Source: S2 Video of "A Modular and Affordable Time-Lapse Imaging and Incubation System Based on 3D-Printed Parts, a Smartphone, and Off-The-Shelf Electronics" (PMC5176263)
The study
The authors build a low-cost system (ATLIS) that adds a smartphone camera, a motorized shutter, a heated onstage incubator and a control unit to a simple inverted microscope, and test it for live imaging of cultured cells.

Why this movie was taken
It is a test of the system with a common assay of cell polarization and collective migration. Human embryonic kidney (HEK) cells were grown in a 6-well plate and a scratch wound was made in the cell layer. No drug treatment or fluorescent marker is described; this is a greyscale transmitted-light view. Medium was HEPES-buffered DMEM with 10% serum, without added CO2; the incubator target was 37 °C. Single panel: the round field is the view through the eyepiece of a Nikon TMS microscope (20X phase objective, 10X eyepiece), photographed with a Samsung Galaxy S I9000. One image every 5 min for about 24 h. No clock or scale bar is visible in the frames supplied.

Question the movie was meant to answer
How do the HEK cells and the scratched area behave over a day of imaging in this system?

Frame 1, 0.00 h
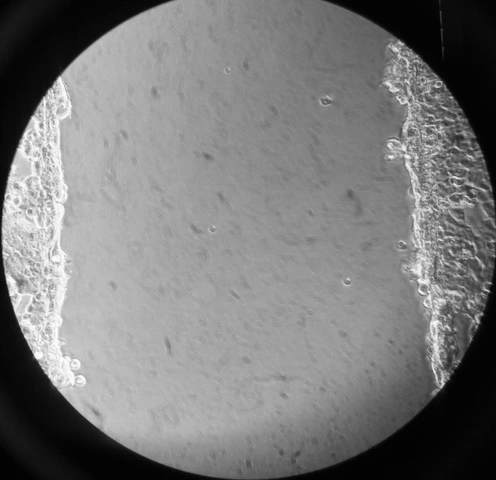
The system is a sheet of HEK cells, held to the plastic by integrin adhesions and to one another by cadherin junctions, that has just lost a broad strip of neighbours. In scratch assays generally, cells at a new free edge are released from contact on one side, polarize through Rac-driven actin assembly, extend lamellipodia and pull followers along through their junctions, while division adds cells behind. HEK cells attach and cohere rather weakly, so they may advance as a ragged front. The movie asks whether they polarize and migrate over a day in HEPES-buffered medium without added CO2, which also tests whether the incubator keeps them healthy.

At this point the sheet is wounded but not visibly responding. Both margins are fairly straight and strongly refractile in phase contrast, so the edge cells are thick, rounded or heaped, probably because the scraping tool pushed and folded the sheet back on itself. Round cells cling loosely to both edges, and no broad, thin lamellipodia are evident. Behind the right margin, cells are flatter and well spread; the left layer has small open spaces, so it is not fully confluent. The wound holds only a few small round bodies, probably dislodged cells or fragments, so closure must come almost entirely from the margins.

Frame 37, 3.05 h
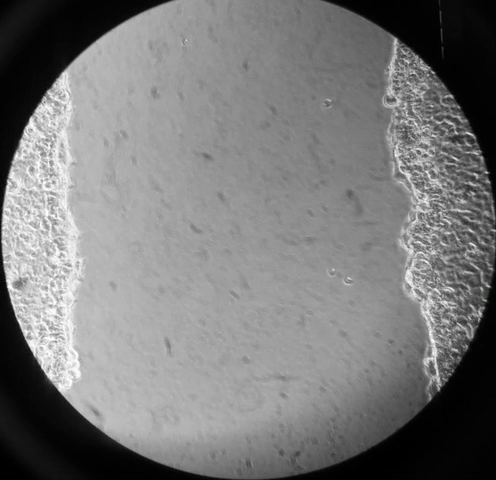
The sheet is recovering from the scrape and re-spreading before it makes much headway into the wound. The open spaces within the left layer, and smaller ones behind the right margin, fill during roughly the first hour and a half. That is too fast for division to explain much of it, so cells that had retracted are probably rebuilding integrin adhesions and flattening against neighbours. Warming may help: in an unscratched HEK layer imaged with the same system, open space also shrank by about a third in the first two hours.

The margins themselves hardly move until about 2 h. By 3 h the left has gained about two-thirds of a cell diameter on average, and the right only about a third, with less than one diameter even in its leading lobes. The straight, heaped rim on the right loosens into broad lobes, and clinging round cells are drawn back into the edge or flattened there. By 2.5–3 h a thin fringe borders several lobes, probably early lamellipodia, although relaxation of the folded rim could also push the edge outward. Neighbours advance together and no cells break away, which suggests that their junctions hold. The wound remains almost entirely open.

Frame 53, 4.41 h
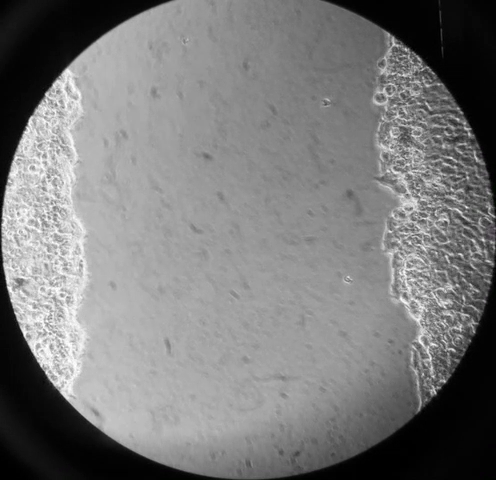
The sheet is now migrating collectively, and the case for active crawling is stronger. The right margin advances by roughly one to one and a half cell diameters, fairly steadily. The left margin advances less, mainly in its lobes. On the right, a thin fringe extends past the heaped lobe, whose thick outline is left behind the new edge. Edge cells are therefore probably extending Rac- and Arp2/3-driven lamellipodia and gripping the plastic through new integrin adhesions, although unfolding of the heap may still contribute.

The right front moves unevenly. From about 3.7 h a pointed protrusion grows at the lip of a notch that lags between two lobes, perhaps a leader-like cell pulling on its neighbours. No cell breaks away, so junctions still transmit tension.

Several round, refractile cells stand out behind the right edge. They could be rounding for mitosis or sitting loosely on top; I see no completed division. One of the paired bodies in the wound disappears by 3.3 h, consistent with detached debris.

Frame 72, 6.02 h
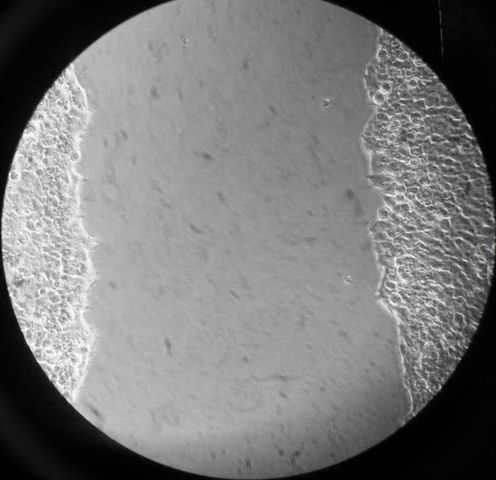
The sheet keeps migrating as a joined front, and its lagging regions now catch up. Most of the right margin advances about one to two cell diameters, but the base of the notch moves nearly twice as far as the lobes beside it, so the notch is only about half as deep by 6 h. The pointed protrusion at its lip gains little, so a leader-like cell dragging its neighbours forward now looks less likely. Cells in the recess probably crawl in while tension along the concave edge helps straighten it; a contractile actomyosin cable could contribute but cannot be seen here.

Nearer the far end of the right margin, the old thick outline fades into a flatter layer behind the new edge, suggesting the heap has largely spread. Two round cells that clung outside the right edge barely move while the sheet passes them, so they are probably loosely attached, with the sheet advancing beneath or around them. Other round cells gather near the notch, but I cannot confirm division.

The left margin gains less, yet extends short, pointed protrusions. The wound remains mostly open.

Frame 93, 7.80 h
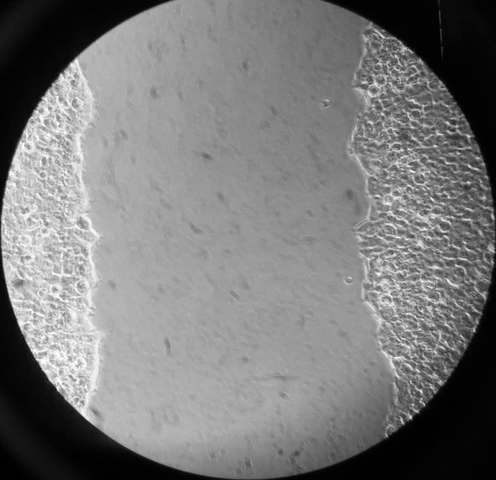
The sheet keeps crawling as a joined front, mostly from the right, where the margin gains about one to two cell diameters while the left gains one at most. A body lying still on the bare plastic confirms true advance: the gap between it and the right edge roughly halves.

The notch persists; its base keeps moving but stays behind its flanks, now as a shallow, smooth arc. Beside it, a different tip from the earlier one sharpens from about 7.2 h. By 7.5–7.8 h, elongated cells line up behind it, roughly along the direction of advance. This favours local leader-like traction: Rac-driven protrusion and new integrin adhesions at the tip, with force passed back through cell junctions. The smooth arc may be held taut between protruding points, perhaps by contractile actomyosin, but it could simply be protruding less.

Round cells at the notch blend into the layer; whether they divided or flattened is unclear. No cell breaks away.

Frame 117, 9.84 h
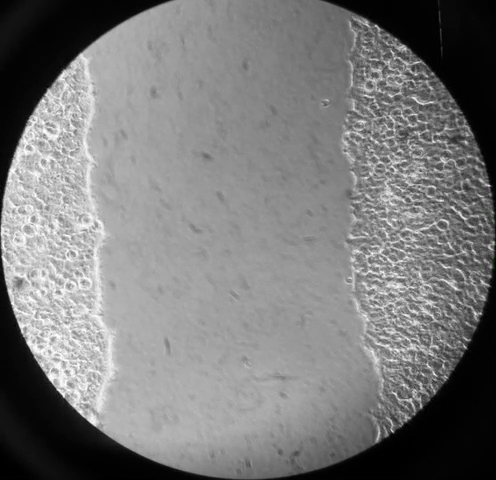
The sheet advances still joined, and its front evens out because the hollows move faster than the points. Along the right margin, the recessed stretches gain about one and a half to two cell diameters while the foremost lobe and the sharpened tip gain less than one. The tip nearly stalls from about 8.1 to 9.2 h and its cells round up around 8.8–9.2 h. A thin protrusion reappears there later, after the smooth arc beside it has almost drawn level.

This weakens my leader-cell reading and corrects my suggestion that the arc was protruding less. Cells in the arc probably crawl on lamellipodia while tension along the concave edge, perhaps actomyosin-based, straightens it. In other epithelia, protruding stretches likewise pause until the hollows beside them catch up, and actomyosin cables are strongest in the hollows (PMC4510701). Elongated followers remain roughly aligned with the advance, as expected if junctions still pass force backward.

The right edge now reaches the still body on the plastic. The left margin gains about one cell diameter, a little more toward its lower end, so it nearly matches the right in this interval. More of its cells look round and refractile, either in mitosis or loosely attached, with no division I can confirm.

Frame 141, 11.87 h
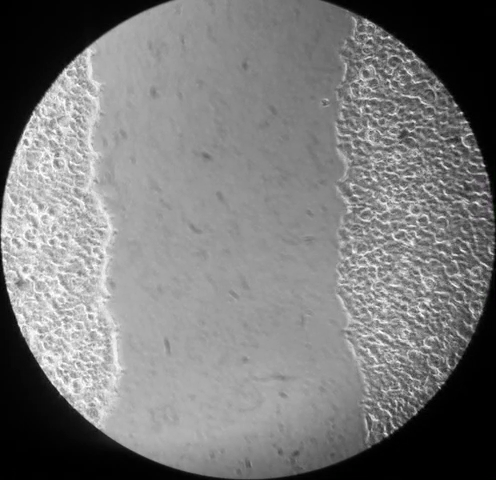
The sheet is still crawling as a joined front, and its right edge first straightens and then breaks back into small scallops. The edge is smoothest near 10.5 h. From about 11 h short concave arcs reappear between pointed cells, so the levelling I described was temporary. Protrusion probably varies from cell to cell while tension, perhaps actomyosin-based, bows the edge between outposts; unequal crawling alone could also do this. Most of the right margin gains about half to one and a half cell diameters, and the lagging far stretch gains the most. Elongated cells behind it stay aligned with the advance, consistent with force passing through junctions.

The small body at the right edge is overtaken by 10.5 h, while another still lies about one cell diameter ahead.

The left margin gains up to about one diameter, forming a lobe where round cells had clung. Many round cells in that layer become indistinct, probably by re-spreading after mitosis or by flattening, though focus may contribute; no daughter pairs are clear.

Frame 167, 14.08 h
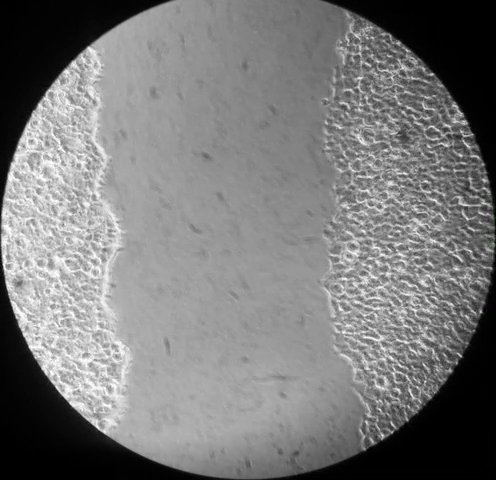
The sheet is still closing the wound as a joined front, with the right side again doing about two-thirds of the work. Much of the right margin gains about one cell diameter, drawing close to the body that lay ahead on the plastic. The far lower end of the right margin, which had gained strongly, now gains less than one, so advance shifts from place to place rather than staying with fixed leaders.

On the left, which gains about half a diameter on average, lobes gain up to one and bear short, pointed protrusions, probably actin-driven and gripping through new adhesions. The smooth arc between them barely advances, which suggests that tension along a concave edge does not by itself ensure catch-up; weak protrusion there could explain the lag.

Round cells stand out behind the right edge around 13 h. One has stayed round since about 12.7 h, and a second touches it by 14 h; they could be daughters, but I cannot trace a division, and the long rounding also fits loose attachment. Another large round cell persists for over an hour: slow mitosis, loose attachment or damage are possible. Continued advance suggests the culture remains viable.

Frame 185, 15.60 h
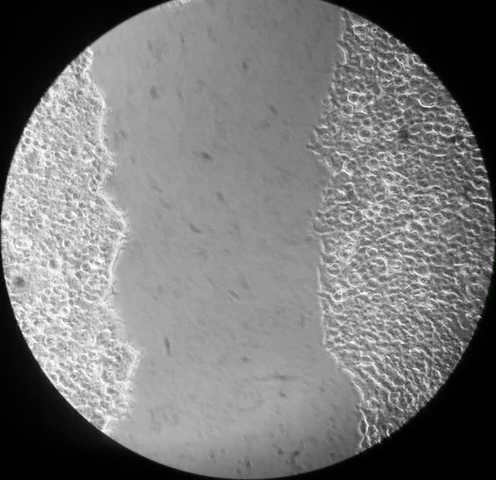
The sheet's front is becoming rougher as neighbouring groups of edge cells diverge: some crawl on, some stall, and one stretch pulls back. On the right, a lobe sharpens from about 14.8 h into a point bearing fine projections and gains about one to one and a half cell diameters, while the base of the notch beside it hardly moves. Thick, refractile cell borders meet behind that notch, perhaps marking cells bunched or stretched by uneven traction. The middle of the right margin gains about one diameter. Its far upper stretch stops, so the body lying on the plastic there is still at the edge instead of being overrun.

On the left, two lobes gain about one diameter, and the smooth arc creeps forward by about half. The far upper stretch instead retreats by up to one diameter, mostly before 15 h. There, adhesions probably slipped or released while actomyosin tension and junctional pull persisted, as weakly attached HEK cells might allow. From about 15.2 h cells of another front begin to show at the top of the view.

The two touching round cells keep their outlines until about 15.4 h. One has then been round for more than two and a half hours, longer than ordinary mitotic rounding, so loose attachment or piling is at least as likely as division.

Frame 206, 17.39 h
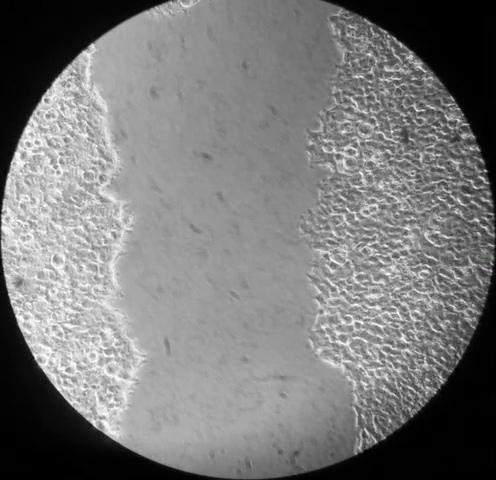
The sheet keeps closing the wound as a joined front, but different groups of edge cells now carry the advance. On the right, the middle and lower stretches gain about one cell diameter, and a new corner projects beside a taut-looking concave edge. The pointed lobe gains little, and its tip has blunted by 17.4 h, so its adhesions probably slipped or its protrusion weakened. The notch beside it still lags, and the far upper stretch slips back slightly, bowing into a hollow.

On the left, the stretch below the earlier retreat gains up to one diameter, as does the hollow above the lower lobe, while the far lower end hardly moves and the sharp notch stays fixed. The third group of joined cells spreads in from beyond the top of the view, so closure is not strictly two-sided.

Behind the right notch, a large round cell or cluster persists throughout, which favours loose attachment, piling or mitotic delay over ordinary mitosis. Deeper in the sheet, two touching round cells from about 16.8 h could be daughters, though I cannot trace their mother.

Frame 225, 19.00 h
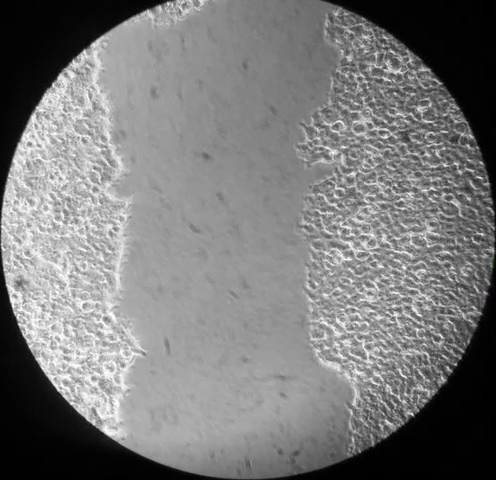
The sheet now advances on the right only, and its cohesion fails locally there: the lagging notch opens into a cleft. At about 17.8 h the large round cell behind the notch loses its outline. A small smooth patch then stands out between thick cell borders just behind the base, separated from the wound by a thin strand of cell; it is probably a hole in the sheet, although a very flat cell could look similar. Around 18.7 h the strand comes free at one end and bare plastic extends inward past it by almost one cell diameter, while the flanks also move forward. The flanks probably pulled apart on the slow cells between them, until cadherin junctions or adhesions to the plastic gave way; loss or contraction of the round cell could have started it. Cells in the lobe beside the cleft look rounder and more loosely packed, so spreading may be weakening there.

The left margin makes no net gain for the first time since it began to move. Its upper stretch and the lobe above its notch gain up to about two-thirds of a diameter, recovering ground after the earlier retreat, but the far lower end loses about half to one, although a pointed process persists beside it. The group from the top gains about one diameter. A round cell drifts over the wound near 18.7 h and leaves it by 19 h, so it was probably floating.

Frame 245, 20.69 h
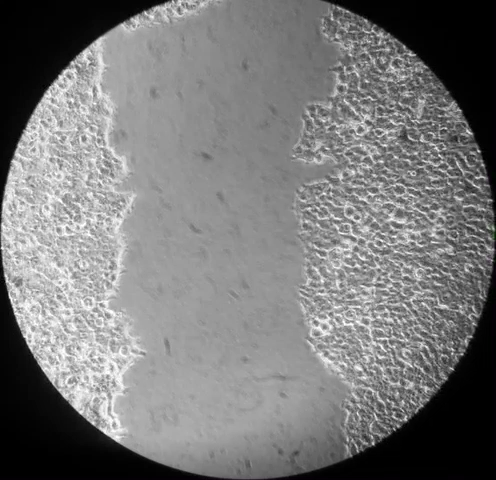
The sheet keeps advancing as a joined front, and the break on the right has not spread. The cleft's base stays nearly fixed while both flanks gain about half to one cell diameter, so it lengthens mainly because its sides move on. Junctions deeper in the sheet evidently hold. The lobe beside the cleft widens along its far shoulder by about one diameter, so my suspicion of weakening spreading there looks too strong.

On the left, there is little net gain. The long-static notch partly fills, mostly after 20 h. Its upper flank probably spreads into the gap, leaving a thin process at the lower lip. The arc below hardly moves. Farther down, a fringed lobe broadens, but the far lower end slips back by up to half a diameter, suggesting adhesions there remain weak. The group entering from the top broadens toward the left sheet without joining it.

Near the lower right corner, several round cells gather from about 20.1 h, perhaps mitotic or poorly attached; I cannot trace a division. A large round body farther back persists, which argues against ordinary mitosis. Another, in the lobe above the cleft, abruptly loses its outline within minutes at about 20 h, by division, flattening or collapse.

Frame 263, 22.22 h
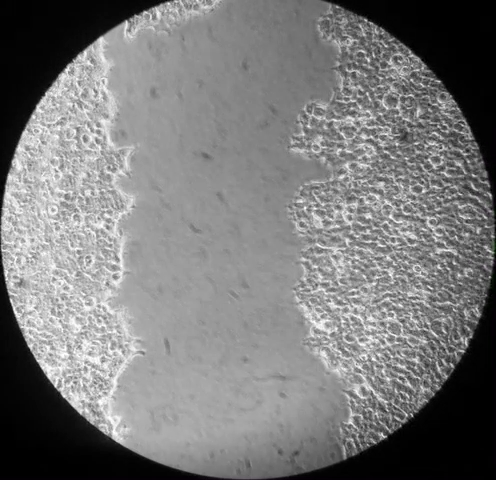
The sheet is still advancing as a joined front but slowly now, and the cleft on the right widens instead of tearing deeper. Its base stays within about half a cell diameter of where it was, while its mouth opens from about one diameter to about two. The flank below bulges out by a little under one diameter. The lobe above first pushes its corner out with a straight, taut-looking edge. That edge breaks up by about 21.5 h, and the corner is blunter and its cells rounder by 22.2 h, probably because adhesions slipped and tension relaxed; its withdrawal does most to open the cleft.

On the left, the upper stretch gains about half to one diameter and a new point projects above the old notch, with a concave edge between them. Below the fringed lobe the edge retreats again, into a smooth arc behind a persistent pointed process, as expected if contraction outpaces weak adhesion there.

The group from the top nears the left sheet without joining it. More cells look round in both layers, from mitosis, loosening or focus; I cannot confirm a division. The wound remains wide open.

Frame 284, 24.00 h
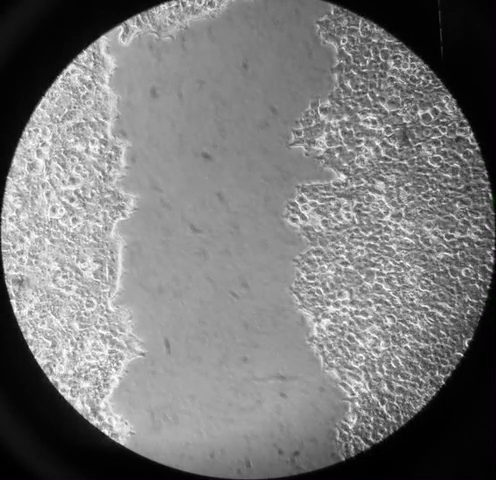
The sheet ends the day alive and still joined, but crawling and pulling back now nearly balance. The right cleft barely changes in depth; after about 23.1 h its inner corner sharpens and digs in by no more than half a cell diameter, so the sheet behind it still holds. Its lower flank forms a straight, taut-looking edge. Above it, the lobe narrows to a thin point as its shoulder draws back and its cells stretch apart, suggesting contraction outpaces adhesion there. Several cells at the lower lobe's tip look rounder, probably gripping weakly. Farther down, the best stretches gain only about half a diameter.

On the left, the upper point blunts after 23.75 h and the concavity beneath partly fills. The smooth arcs stall or recede slightly, while the far lower end regains up to about one diameter. The top group broadens but remains separate.

Deep in the left layer, a large cell rounds up beside or beneath a small bright body that was already there at 22.2 h, so this pair is probably not two daughters. The wound has narrowed over the day to about half its starting width but remains wide open: HEK cells migrated collectively here, slowly and unevenly.

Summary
The wounded HEK sheet closed part of the gap by collective migration, with edge cells gripping the plastic and staying joined to their followers. Lamellipodia, integrin adhesions and cadherin junctions probably drove this, but none is labelled. Over the first 2 h, cells re-spread and filled spaces behind the margins, which hardly moved; the heaped edges then loosened. From about 3 to 17 h both margins advanced, the right one further. Its front levelled by about 10.5 h, then became scalloped again. After 14 h the front roughened: the far upper right stopped, part of the left margin retreated by 15 h, and a third group entered from the top from about 15.2 h. The left margin made almost no net gain after 17.4 h. A right-hand notch opened into a cleft at about 18.7 h, apparently through a small hole behind it. The cleft's base then stayed nearly fixed while its flanks moved on, so it lengthened and widened. By 22–24 h, advance and retraction nearly balanced. Division probably added cells, but I could not confirm one.

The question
The movie answers the question partly. The HEK cells stayed attached and motile for a day and moved as a joined sheet, narrowing the mid-wound gap to about half, from roughly 33 to 17 cell diameters, without closing it. The 0.00, 6.02 and 14.08 h frames show the advance; 19.00 and 24.00 h show slowing, the cleft and a ragged edge. The right margin supplied roughly two-thirds of the narrowing. Protrusions and aligned cells behind the right edge suggest polarization, but no polarity marker confirms it. Continued movement suggests the incubator supported the cells. With one field and no control, slowing cannot be assigned to the culture conditions, and speeds lack a physical scale.

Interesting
1. Hollows often outran points (about 4.4–10.5 h), as in other epithelia, where actomyosin cables are strongest in hollows (PMC4510701); later notches and arcs stalled. Edge tension may help only while cells there protrude. The motion is clear; the mechanism is a guess. Image actin and myosin, then compare laser cuts of the edge with local Rac inhibition.

2. The cleft opened where slow cells lay between advancing flanks, after a round cell behind the notch lost its outline, and part of the left edge retreated. Traction may exceed junction or adhesion strength. I am confident of the cleft and the retreat, less so of the hole, and do not know which link failed. Combine traction force microscopy with cadherin and paxillin reporters, and vary the matrix coating.

3. Closure slowed from about 1.4 cell diameters per hour at 3–4.4 h to 0.7–1 at 12–15.6 h, 0.3–0.4 after 17.4 h and under 0.1 at the end. In a narrower gap made with an insert and kept in CO2, wild-type HEK-293 fronts instead sped up over 15 h (PMC8616168). Weaker adhesion, crowding, scrape damage or drifting medium could contribute. The slowing is certain; its cause is not. Log pH, temperature and osmolality, refresh the medium midway, run a CO2 control, and track a nuclear label with a mitosis inhibitor.

